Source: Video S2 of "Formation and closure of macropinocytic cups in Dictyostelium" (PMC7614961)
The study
The authors use lattice light-sheet microscopy, 3D image analysis and a physical model to study macropinocytosis, the uptake of droplets of medium into micron-sized vesicles, in Dictyostelium amoebae.

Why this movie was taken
It is part of the basic description of macropinocytosis in the axenic strain Ax2, with no drug or added mutation described. The living cell, in a simple low-fluorescence medium, expresses PkgE-PH-GFP (green), a reporter for the membrane lipid PIP3, and lifeAct-mCherry (magenta), a reporter for F-actin. Each frame is a set of maximum-intensity projections of the whole volume from three directions: x,y top left, x,z bottom left and y,z top right; the bottom right is empty. The same cell is shown in all three. The printed clock runs from 0 to 358 s over 200 frames, about 1.8 s apart. The length of the scale bar is not stated for the movie.

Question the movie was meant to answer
Where are PIP3 and F-actin in the cell as it takes up medium, and how do the structures they mark change over time in 3D?

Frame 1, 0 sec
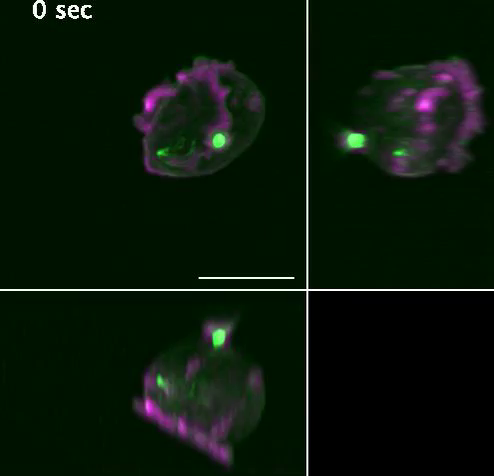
This is a single axenic Dictyostelium amoeba, which feeds by engulfing medium. In this strain, known to lack the RasGAP NF1, active Ras and PI3-kinase build PIP3 domains in the plasma membrane. SCAR/WAVE and Arp2/3 are thought to polymerise actin around each domain's rim, raising a wall that encircles fluid, closes and pinches off a macropinosome. New macropinosomes normally keep PIP3 briefly, then lose it as they mature. With PkgE-PH marking PIP3 and lifeAct marking F-actin, the movie asks how the two are arranged in 3D as cups form and close.

At the start the cell already has one strong PIP3 domain, a compact patch on a small projection from its free surface. The side views show F-actin flanking it and flaring outward beyond it, the arrangement expected of a small cup with PIP3 lining its inside; one frame cannot say whether it is growing or closing. Fainter PIP3 streaks within the cell outline may be crumpled membrane of a recently internalised macropinosome. Elsewhere the membrane carries little PIP3, so the signal is local. Much F-actin lies in a flat, ruffle-edged sheet on the opposite face, probably where the cell grips the substrate, largely without PIP3: actin assembly there evidently does not need a strong PIP3 domain.

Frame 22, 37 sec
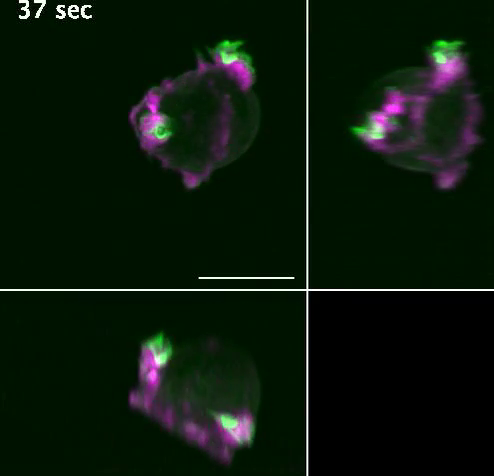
The cell finishes one gulp and starts the next elsewhere. The compact PIP3 domain at the free surface was a cup closing, or just closed: from about 7 to 18 s it moves into the cell body as a shrinking, partly ring-like vesicle, leaving a fading F-actin tuft at the surface. Moving inward while the actin stays behind fits a pinched-off macropinosome better than a collapsing cup. Its PIP3 is almost gone by 25 s, probably through phosphatases and loss of PI3-kinase input. The older internal streaks fade too, supporting their reading as an earlier macropinosome.

From about 18–25 s, new PIP3 patches appear at well-separated sites along the margin of the basal actin sheet, then brighten and enlarge. By 37 s two prominent F-actin-backed projections carry PIP3; one has extended up the cell's side and shows a small PIP3 ring, probably a cup. In other Dictyostelium cells most new cups that do not split from old ones also start near the cell base, yet PIP3 patches still form after F-actin is depolymerised (PMC5154761). The basal ruffles may therefore bias where domains arise, but a scaffold is not required.

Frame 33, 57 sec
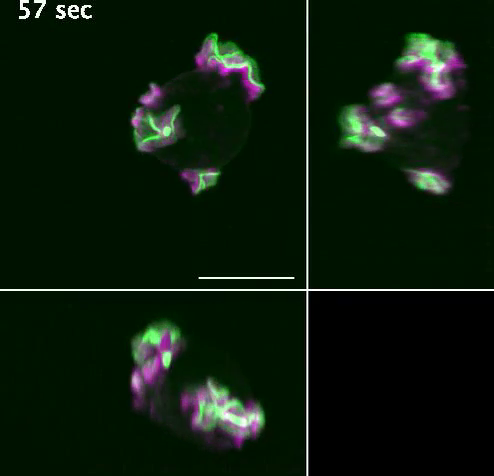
The cell is now expanding several PIP3 domains at once and concentrating its F-actin around them. The largest spreads from a compact patch into a long, folded ribbon along the cell margin, with F-actin beneath it: macropinocytic ruffles growing, not yet a sealed cup. A third projection, actin-rich but PIP3-poor at 37 s, gains PIP3 from about 41–45 s and broadens, which strengthens the idea that domains can arise on existing ruffles.

On the cell's side, the small ring fills in and unfolds into branching sheets by 50 s. By 54 s a compact, very bright PIP3 body separates at its inner end, with F-actin between it and the outer sheets. It is probably a small macropinosome sealed from the cup's base, though a deep pocket or tight fold is possible.

Meanwhile the basal actin sheet breaks up, and by about 54 s its F-actin signal is roughly half that at the start. Disassembly there probably frees actin and Arp2/3 for the cups. The PkgE-PH haze of the cell body also falls by about half, as expected if the growing PIP3 domains draw the reporter out of the cytosol.

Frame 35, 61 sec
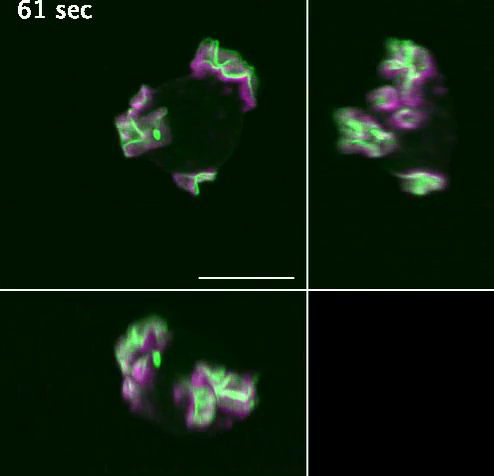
The cell now appears to be separating a small macropinosome from its side ruffle while organising new cups beside it. The compact PIP3 body loses most of its overlapping F-actin by 61 s but keeps its strong PIP3, and a gap opens between it and the PIP3 folds that met it at 57 s. This strengthens the reading of a sealed vesicle over a deep pocket, though no lumen is resolved. Actin probably disassembles first, with PIP3 turnover to follow, as is known for new macropinosomes.

Next to that ruffle, two small F-actin projections gain PIP3. Seen from the side, the lower one becomes a ring with a dark centre, with PIP3 inside an F-actin surround: probably a cup viewed toward its mouth, and the arrangement expected if actin builds the wall around a PIP3 domain.

The large marginal ruffle keeps refolding and spreads its PIP3 sheets with F-actin beneath and beside them, but shows no clear closure. The opposite, third projection also remains an open, folded sheet. At the same time the cell's flat basal face rounds up within a few seconds as its remaining F-actin fades, so the cell is probably loosening its grip on the substrate.

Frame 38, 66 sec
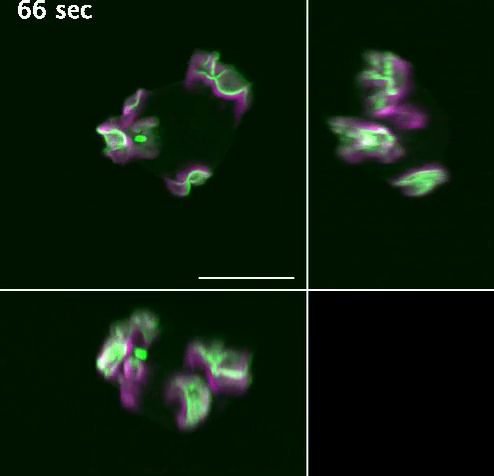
The cell is shaping its folded ruffles into cup-like hollows while pushing the side ruffle further outward. In that ruffle, PIP3 draws together from branching sheets into a curved wall around a small hollow, with strong F-actin and PIP3 together at the outer lip. The third projection bends from a sharp fold into an S whose PIP3-lined limb curls around a space, and part of the marginal ruffle rounds into a bowl. F-actin flanks all three, consistent with actin walls bending PIP3 membrane around fluid, but none has visibly sealed.

The compact PIP3 body turns through roughly a right angle, stays bright and largely free of F-actin, and travels with the ruffle. Its tumbling further supports a detached vesicle.

The small ring reported at 61 s fails to mature: its PIP3 fades and it becomes an actin-rich streak, with no PIP3 vesicle seen leaving. It was probably an abortive cup whose PIP3 domain was not sustained; its neighbour keeps PIP3.

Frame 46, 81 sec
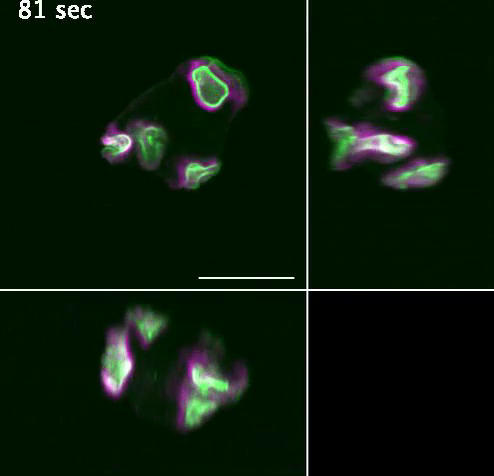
The cell brings its large marginal ruffle to the point of closure. The PIP3-lined bowl stays open outward until about 79 s; then its bright wall joins within about 2 s into a smaller, continuous ring jacketed by F-actin, with a small compartment partitioned off at one end. The ring takes in nearly all the strong PIP3 and leaves only a faint PIP3 lip outside. This fits closure at the lip, in which the rim turns inward and meets and most of the PIP3 domain is internalised (PMC7616836). Sealing is probable, but a narrowed mouth would look similar.

The compact PIP3 body shrinks and fades, and is gone by about 75 s. That is roughly 20 s after it separated, much like the first vesicle, and supports a macropinosome losing PIP3 by lipid turnover after its actin.

Both small projections beside the side ruffle now fail: the neighbour that kept PIP3 at 66 s also loses it, and their F-actin then disassembles. Actin apparently cannot be sustained there without a PIP3 domain.

The side ruffle resolves into a narrow, actin-rich cup still open outward and a separate PIP3 patch with growing folds. The third projection unbends and pleats without sealing.

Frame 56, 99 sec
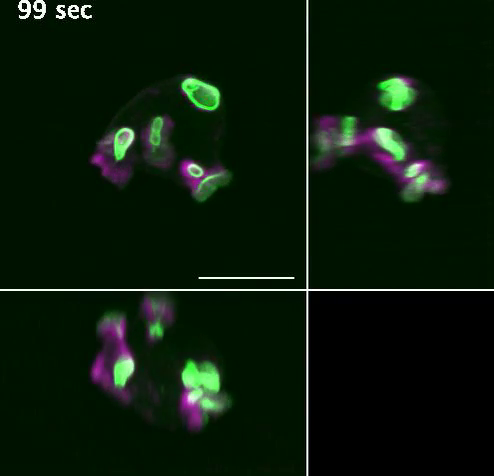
The cell now turns most of its open ruffles into probable macropinosomes. The large ring draws inward and its PIP3 brightens until about 94 s. The lip outside it loses PIP3 by about 86 s, then its F-actin cap shrinks after 90 s; by 99 s the ring has shed most of its F-actin jacket while its PIP3 remains near its peak. This makes sealing much more likely than a narrowed mouth, and again actin goes before PIP3. The fading of the leftover lip fits closure at the lip, which uses up the domain.

In the side ruffle, the separate patch gathers into a narrow, waisted ring by 86–90 s, and the actin-rich cup closes to a teardrop by about 93 s, with F-actin and weak PIP3 left outside.

The third projection curls into a hook, and by 99 s a small, actin-jacketed PIP3 ring lies inward of a remaining PIP3 sheet. Here the deep end appears to pinch off and the outer wall stays at the surface, as in closure at the base, which leaves PIP3 behind on the plasma membrane (PMC7616836). These three rings are still flanked by F-actin, so they probably sealed recently, or are still sealing.

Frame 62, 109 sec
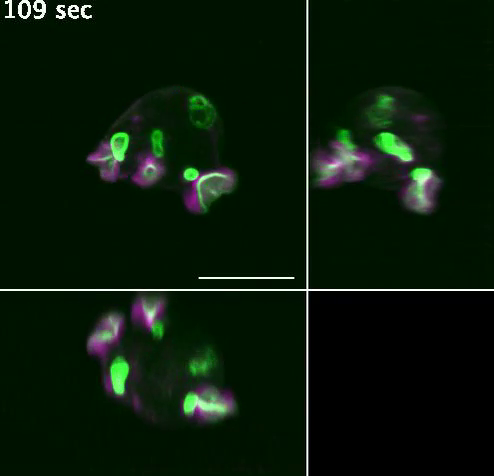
The cell now carries a batch of macropinosomes at different stages of maturation while its leftover ruffles regrow into new cups. The three rings flanked by F-actin at 99 s lose most of that jacket by 106–109 s yet keep strong PIP3, and they lie inward of the ruffles, so all three have very probably sealed. The third projection's ring also contracts to a small, very bright vesicle. The older, large macropinosome is a step ahead: its last F-actin goes by about 106 s and its PIP3 falls from about 102–104 s to less than half its peak by 109 s, when its outline is smaller and two-lobed. Phosphatases are probably removing its PIP3. The side compartment already present at closure accounts for the lobes, while the shrinkage suggests crumpling or fluid loss.

Outside these vesicles, the third projection's PIP3 sheet widens into a curved, F-actin-backed wall. Beyond the waisted vesicle, a small PIP3 ring forms within F-actin, and the lip beside the teardrop regains PIP3 folds. Closure at the base of a cup thus apparently leaves membrane and actin that the cell can reuse, whereas the marginal ruffle that closed at its lip leaves no new cup.

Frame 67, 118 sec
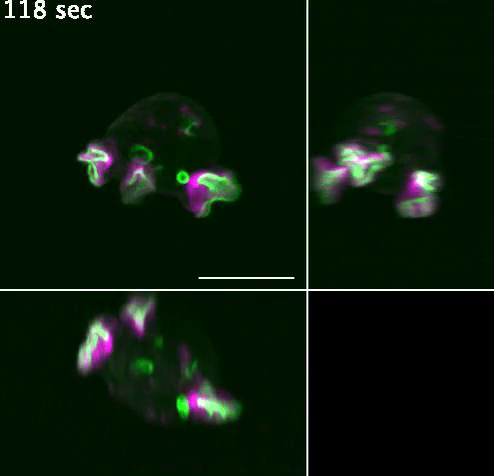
The cell clears PIP3 from its macropinosomes roughly in the order they closed, while its next cups grow. The oldest collapses to a crumpled remnant, the waisted one dims to a trace, and the teardrop rounds up, shrinks and becomes a faint arc by 118 s. The third projection's vesicle, the last to form, stays brightest; as it dims, its ring and dark lumen become plain. This order fits each vesicle starting its own lipid-turnover clock at sealing. Small F-actin patches appear near the oldest remnant, possibly from WASH-driven membrane recycling, but projection overlap could mislead.

At the surface, PIP3 intensifies in the lip beside the former teardrop, which folds into several loops with F-actin concentrating on its cell-body side. The neighbouring small ring opens into a V-shaped, actin-based cup and spreads outward. The third projection's smooth wall buckles from about 115 s into a tight pocket beside a thick F-actin mass, perhaps because actin pushes the membrane there. None visibly seals.

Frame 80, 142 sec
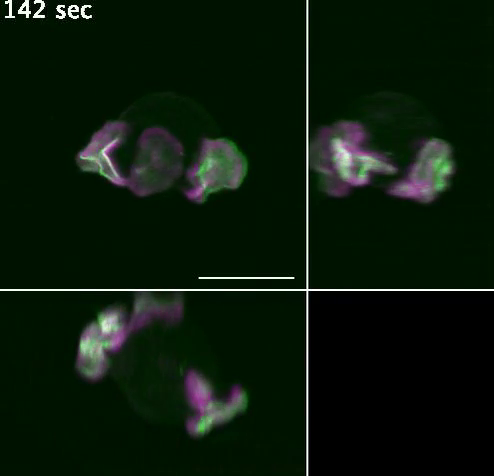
The cell completes another gulp from its third projection, then puts most of its PIP3 and F-actin into three broad open structures. The tight pocket seen at 118 s closes to a ring by 122 s and separates by 126 s. Its F-actin jacket is almost gone by 129 s while PIP3 stays strong, then PIP3 drops sharply by 135 s and is lost by 142 s. This repeats the actin-first, PIP3-later order within about 20 s. The older vesicles also lose their remaining PIP3, mostly by 126 s.

The leftover lip spreads into a wide bowl, supporting reuse after partial closure. The V-shaped cup loses its pointed actin base and widens into a broad hollow, its dimmer PIP3 perhaps spread over more membrane; its outer part meets the volume edge, so its mouth cannot be judged. The looped ruffle unfolds into an angular sheet, and its F-actin reaches this cup by about 138–142 s. They may be merging, though contact or overlap is possible.

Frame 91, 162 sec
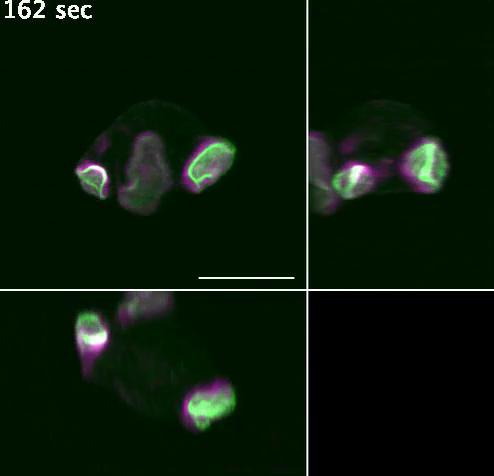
The cell consolidates two open ruffles into compact cups, and F-actin now sits mainly outside their PIP3 walls. The third projection's wide bowl gathers strong PIP3 along its cell-body side by 149 s, then rounds into a nearly continuous ring by 154–158 s. Its actin-rich foot fades while an F-actin jacket persists toward the cell body, probably supporting the cup base. By 162 s its lower wall folds inward; sealing is possible but unproven.

The side ruffle contracts into a small hollow with a bright PIP3- and actin-rich wall facing the cell. Its outlying limbs lose PIP3 first and their F-actin then shrinks, suggesting that without the lipid signal actin is not renewed.

The broad dim cup elongates without closing. A gap now separates it from the side ruffle, so the merger suggested at 142 s did not occur.

A PIP3-free F-actin patch flares at the opposite cell edge for under 10 s, probably a brief cortical burst unrelated to a cup.

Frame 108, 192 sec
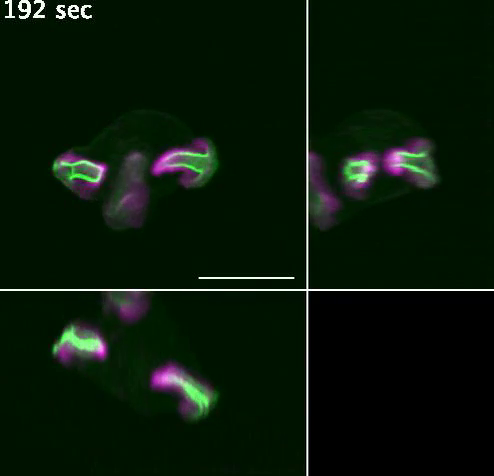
The cell deepens its two main cups, and only the side ruffle now appears to be closing. That ruffle first opens into a triangular funnel with F-actin concentrated at its inward-pointing tip. Its walls then fold from about 187 s, and by 192 s they enclose an elongated PIP3 compartment, with a PIP3 cross-wall separating it from a smaller outer pocket. This resembles earlier closure partway down the wall, although a fold is possible and F-actin still flanks the compartment.

The third projection did not seal: the near-complete ring at 162 s was a transiently narrowed cup or overlapping walls. It narrows into a deep pocket with two nearly parallel PIP3 walls, apparently open outward. F-actin thickens at its inner end, probably supporting the base and perhaps drawing the walls together there.

The broad dim cup narrows and keeps only weak PIP3 while F-actin becomes more prominent, perhaps a domain failing, but the volume edge still hides part of it.

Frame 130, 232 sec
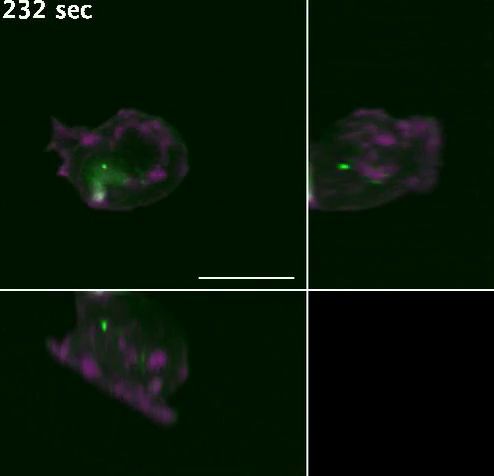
The cell completes two large gulps, then largely shuts down cup formation in the imaged volume. By 199 s the third projection's parallel PIP3 walls have joined at their outer end, leaving a separate PIP3 sheet outside: closure toward the base of a deep cup. The side ruffle's compartment becomes a closed ring. PIP3 on both rises by about 1.4–1.5 times to a peak near 207 s, while their F-actin jackets thin from about 200 s and are mostly gone by about 214 s on the third projection's vesicle and 220 s on the side one, so both very probably sealed. The third projection's vesicle contracts and dims first, and both are nearly PIP3-free by 225–232 s: actin loss again leads lipid loss, but only by some seconds.

The leftover lips lose PIP3 but briefly keep F-actin. At the side ruffle's lip, a bright PIP3 spot with F-actin appears by 212 s, sheds its actin and moves inward by 232 s, probably a tiny macropinosome.

The broad cup's PIP3 fades by about 205 s and its F-actin shrinks toward the volume edge, so failure cannot be told from moving out of view. A PIP3- and actin-positive patch with diffuse PIP3 remains at that edge close by. The cell re-flattens, F-actin recovers across its basal face by about 220–230 s, and the cell-body haze of both reporters partly recovers, consistent with actin and reporter being released from the cups.

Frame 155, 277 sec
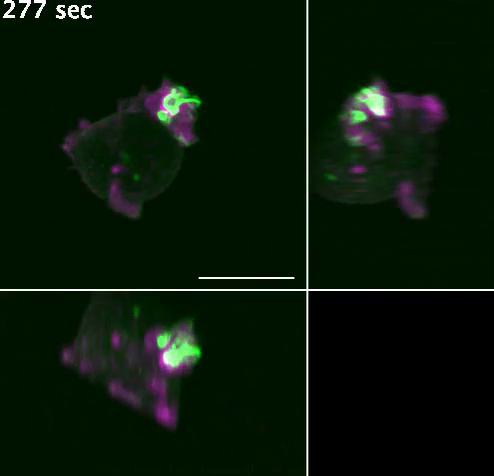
The cell restarts cup formation, now at a single site. F-actin first builds up along one margin of the basal sheet. Faint PIP3 appears there by 246 s, becomes strong by 255 s, then spreads and folds. This again fits a domain arising on an existing ruffle. By 270 s its PIP3 walls curl into a bowl, and by 277 s they form a small ring, with a PIP3 sheet extending outward and F-actin around it. This is probably a narrowing cup; sealing is unproven. A smaller PIP3 patch lies beside it. The basal sheet gathers into narrower patches, but its total F-actin rises until about 260 s and has fallen only slightly by 277 s, so one growing cup does not yet drain it.

From about 250 s a large, mesh-like PIP3 vesicle enters from the volume edge, close to where the broad cup and the later edge patch lay; it crumples by 270 s and is almost PIP3-free by 277 s. The cell therefore probably took another gulp just outside the imaged volume, perhaps from that cup. A second, compact PIP3 vesicle enters from the same edge at about 264 s. The tiny macropinosome moves deeper and dims by 246 s; a similar spot remains nearby until about 264 s, so small vesicles may keep some PIP3 for longer.

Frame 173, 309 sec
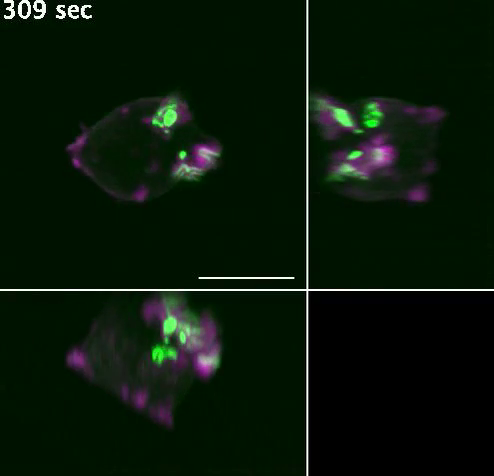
The cell takes its main cup through another gulp while two neighbouring ruffles grow and begin to close. At 277 s the small ring still had a PIP3 sheet outside it. By 282–288 s the walls have joined into an elongated, two-lobed compartment, while the outer lip loses PIP3 but keeps F-actin. The compartment then draws inward, is largely F-actin-free by 304 s, and by 309 s is crumpled and dimmer, so it very probably sealed.

The brightest oval at 309 s is not this vesicle: the side views place it nearer the volume edge. The smaller patch beside the cup spread into a PIP3- and actin-rich wedge, and the oval forms at its inner end, probably a new, closing macropinosome.

The other, actin-rich, PIP3-poor ruffle gains a wavy PIP3 sheet by 293 s, again fitting recruitment onto existing actin. Its inner part curls by 304 s into a compact body that has separated by 309 s with little F-actin, probably a small macropinosome, leaving folded, actin-backed PIP3 sheets outside.

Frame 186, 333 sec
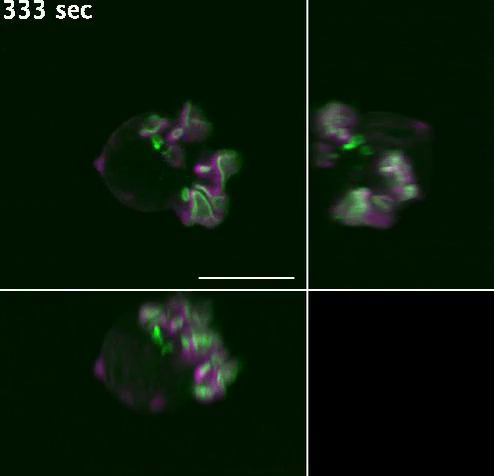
The cell commits most of its F-actin to cups on one side while its opposite edge retracts. Basal actin patches shrink and the angular body rounds up by 333 s, probably as adhesions release, though the cause is not visible.

The bright oval proves to be a sealed macropinosome: it moves inward as a round, nearly F-actin-free ring by 320 s, then dims over the next 10 s or so. The compact body by the side ruffles also loses its PIP3, by 333 s, confirming the timing of earlier vesicles, and the older crumpled one shrinks to remnants.

The leftover ruffles are reused. By 320 s the wedge forms a second PIP3 ring, which narrows within F-actin by 329 s. The actin-rich ruffle leaves an actin-jacketed PIP3 body at its inner end by 329 s, and the wavy ruffle unfolds into broad diverging PIP3 walls with a small compartment at their base. These three may be sealing, but are unproven. A new PIP3 loop also appears on an actin patch beside the wedge.

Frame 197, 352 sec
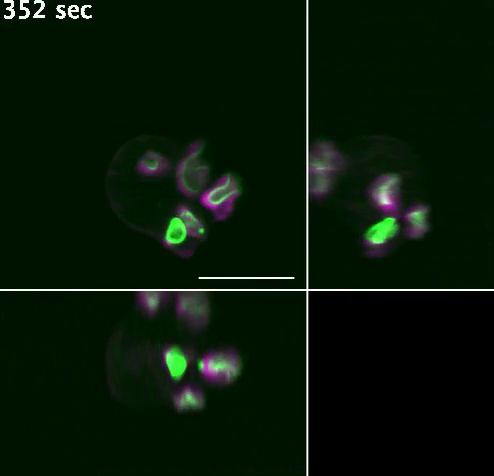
The cell completes its largest gulp of this late phase and clears smaller ones. The wavy ruffle's diverging PIP3 walls join within about 3 s into a teardrop-shaped ring inside F-actin, with a PIP3 lip outside. The ring sheds its actin, rounds up and moves toward the cell body, so it very probably sealed. Its PIP3 brightens as the lip loses lipid, then F-actin. PI3-kinase probably stays active on the sealed membrane before turnover dominates, though membrane compaction or overlapping walls could add signal.

The small compartment at the base of those walls comes free of F-actin and loses its PIP3 by about 342 s. The wedge's second ring and the actin-jacketed body also lose F-actin and then PIP3, by about 347–349 s, so all three had very probably sealed. A tiny PIP3 vesicle persists beside the large one.

The actin-rich ruffle's angled wall folds into a narrow U, open outward, with F-actin strongest around its inner end, probably supporting the base. The wedge leaves a broad curved wall, and the new loop remains an actin-ringed cup, but both meet the volume edge. F-actin disappears from the retracting edge, leaving nearly all of it at the ruffles.

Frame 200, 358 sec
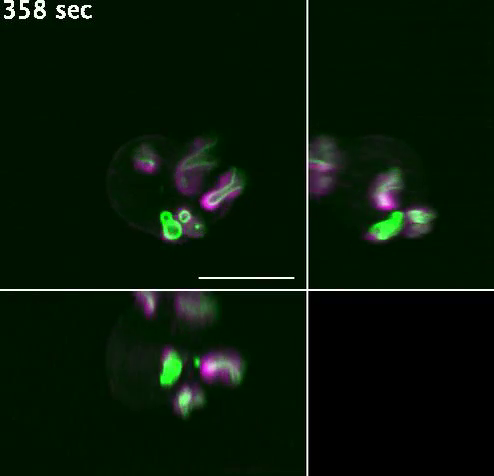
The cell deforms its newest large macropinosome while closing a further small cup beside it. Between 354 and 356 s the large vesicle changes from a teardrop to a ring with a small, connected lobe pointing into the cell. It keeps very strong PIP3, so lipid turnover does not yet dominate. The lobe may reflect squeezing or fluid loss, but rotation or overlap with another vesicle could look similar. F-actin in the leftover lip fades.

Next to it in projection, but at a different depth, an F-actin-backed PIP3 hairpin rounds into a small ring within about 4 s. It is probably a small cup closing; with F-actin still beside it, sealing is unproven.

The narrow U lengthens and its PIP3 walls draw together, with F-actin strongest at its inner end, while the F-actin flanking it disappears. It remains apparently open. The wedge's wall splits into diverging sheets, and the actin-ringed loop collapses to a streak, perhaps failing or leaving the volume. The movie thus ends with cups and vesicles at staggered stages.

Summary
This axenic amoeba drinks through PIP3 domains in its plasma membrane. Active Ras and PI3-kinase are known to build these domains, and actin polymerisation is thought to raise walls around them. At 0 s the cell has one compact PIP3 domain, which is internalised by about 18 s, and a basal F-actin sheet. From 18–57 s new domains appear at several sites, often on existing ruffles, while basal F-actin fades and the flat base then rounds up. They fold into bowls by 66 s, and a batch of macropinosomes very probably seals between about 80 and 109 s. Leftover ruffles regrow into cups (142 s), giving another small gulp near 122–126 s and two large ones by about 199–212 s. Cup formation then nearly stops in the imaged volume, the cell re-flattens and basal F-actin returns. Cup formation restarts at one ruffle from about 246 s (277 s), spreads to neighbours and continues to the end, when the base rounds up again. Sealed vesicles often brighten in PIP3, lose F-actin, then lose PIP3; most are nearly PIP3-free about 20–40 s after closure. Some small domains fail without visible uptake (66–81 s).

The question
The movie answers it partly: clearly for location and sequence, less so for closure. PIP3 is confined to patches, cup walls and new vesicles. F-actin lies outside these walls, often strongest at the cup base, and also forms PIP3-free basal structures (0, 232 s). Flat or folded domains become bowls, narrow, and separate as PIP3 rings that shed F-actin, move inward and then lose PIP3 (79–118, 187–232, 333–352 s). Cups appear to close in two ways: at the lip, taking in nearly the whole domain (79–86 s), or toward the base of a deep cup, leaving PIP3-lined wall outside (95–99, 194–199 s); both are described for these cells (PMC7616836). Maximum projections can superimpose walls at different depths, so the moment and site of sealing remain inferred; the near-complete ring at 162 s later proved open. The volume edge cuts off some cups, and at least one vesicle entered from beyond it (250–277 s).

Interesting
1. The route of closure seems to set what comes next. The marginal ruffle, closed at its lip, leaves no new cup (81–109 s); the third projection, pinched off deeper, leaves wall that builds the next cup (99–142 s), though after 199 s its leftover wall loses PIP3 instead. Base closure could save rebuilding a domain. I am fairly confident of the pattern, less of membrane continuity. Test: segment the full volumes with a membrane marker and fluid dye, and relate the PIP3 left outside to whether a new cup forms.

2. PIP3 sometimes appears on F-actin ruffles that already exist (41–45, 246–255, by 293 s), yet F-actin dwindles where PIP3 fails (66–81 s). PIP3 patches are known to form without F-actin (PMC5154761), so actin is not required; it may only bias where domains arise, which then sustain it. Confidence is moderate, since weak early PIP3 could be missed. Test: image active Ras alongside, and map where new domains start before and after Arp2/3 or PI3-kinase inhibition.

3. Basal F-actin falls to about a quarter as cups grow (32–65 s), returns when they stop (205–232 s), and nearly vanishes during the late cups (309–345 s), suggesting competition for shared actin machinery. It does not fall while the single new cup starts (246–270 s), so the number or size of cups may matter. Cytosolic PkgE-PH also drops by about 60% as domains grow (30–65 s), as expected if they draw in the reporter. Confidence is moderate for the pattern and low for the cause, since the base rounds up at the same times and loss of adhesion could also explain it. Test: quantify raw intensities in many cells, and trigger or block cups with optogenetic Ras or PI3-kinase inhibition while imaging adhesion.

